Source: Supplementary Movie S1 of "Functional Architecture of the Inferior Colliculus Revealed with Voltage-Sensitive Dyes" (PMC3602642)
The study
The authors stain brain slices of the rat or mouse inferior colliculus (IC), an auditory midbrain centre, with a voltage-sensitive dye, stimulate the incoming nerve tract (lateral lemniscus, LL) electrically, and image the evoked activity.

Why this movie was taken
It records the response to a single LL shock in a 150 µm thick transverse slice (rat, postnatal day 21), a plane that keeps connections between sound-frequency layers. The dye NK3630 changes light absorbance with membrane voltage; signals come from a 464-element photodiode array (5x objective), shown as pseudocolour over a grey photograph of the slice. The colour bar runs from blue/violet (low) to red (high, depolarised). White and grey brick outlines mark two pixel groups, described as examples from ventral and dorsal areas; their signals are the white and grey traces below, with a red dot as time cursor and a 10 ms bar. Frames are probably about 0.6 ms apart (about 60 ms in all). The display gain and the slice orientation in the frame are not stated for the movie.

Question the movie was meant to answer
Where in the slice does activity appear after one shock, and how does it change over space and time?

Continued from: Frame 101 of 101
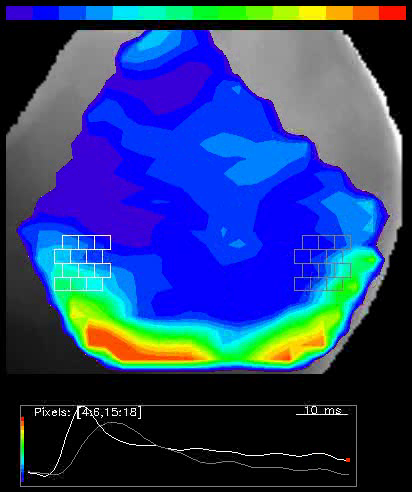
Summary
Lemniscal axons bring auditory input into the collicular layers, where local neurons can spread it. The network starts at rest. At about 5 ms (frames 9–10) the ventral group depolarises on its outer side, probably through incoming spikes and near-synchronous glutamate EPSPs. By 6 ms the middle of the slice forms its own focus, joined to the ventral halo by 7 ms. The ventral group peaks near 11 ms and is repolarising by 13 ms, probably as EPSPs end and potassium currents, perhaps with inhibition, act. The dorsal group begins about 2 ms after the ventral group, peaks near 16 ms and stays above half-maximum for roughly 16 ms, against about 10 ms ventrally. The mid-slice focus fades in place. The dorsal trace reaches baseline by 60 ms. A ventral tail remains near one-fifth of peak. NMDA-receptor or glial depolarisation could carry it (with this dye in hippocampus, glia contribute to both fast and slow signals [PMC4455916]), but the adjoining lower margin may contribute. No second response appears.

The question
The movie answers this partly. It shows clearly that one shock evokes widespread activity across the slice, first ventrally (frames 9–10), with mid-slice close behind (frames 10–13), then dorsally (frames 16–26). Activity fills in between separate foci instead of crossing as one smooth wave, and dorsal depolarisation outlasts the fast ventral phase (frames 26–43). Much of the apex and the flank above the ventral group show no clear excitation. The movie does not show the route: lemniscal branches of different speeds and local synapses both fit. Without a marked shock, stimulus site or blocker, true latency, fibre entry and inhibition stay uncertain. The lower margin is the border of the detector field, not necessarily the slice edge, so activity may enter from outside the view. It was already high at frame 1. Its ventral part stays near or at the top of the scale late in the recording, while the part beside the dorsal group rises and partly decays with that group, so signal and artefact are probably mixed there. The companion laminar-slice recording shows no such band before its response, so the band is not a fixed property of the array.

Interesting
Mid-slice tissue has its own maximum (frames 11–26) and fades in place. Lemniscal branches may reach these layers directly, with collaterals adding later; densely linked local excitatory neurons are known in the colliculus [PMC10245754]. I am moderately confident. Blocking AMPA and NMDA receptors would isolate axonal spikes there; cutting between the foci would test the connection.

A pocket beside the dorsal group falls about a step below its starting level as its surroundings depolarise (frames 13–16), then depolarises late (frames 18–23) and returns to baseline early (frames 37–52), while its neighbours stay depolarised. Sparse late input or local inhibition could explain this. The timing is fairly secure, the cause is not. Repeating it in other slices, with GABA-A and glycine blockers and whole-cell recording in the pocket, would separate these.

The flank above the ventral group starts to sink by frame 13, as its neighbours depolarise. Its core reaches the bottom of the scale by about frame 19 and stays there to the end, about 50 ms, with only its borders shifting. Inhibition bordering excited layers could start this, but the fall outlasts the excitation, shows no recovery and, early on, mirrors the rise of the lower margin on the opposite side. Slight tissue movement or drift is therefore at least as likely, so confidence is low. No-shock trials, a second wavelength to detect movement, and inhibitory blockers would test it.

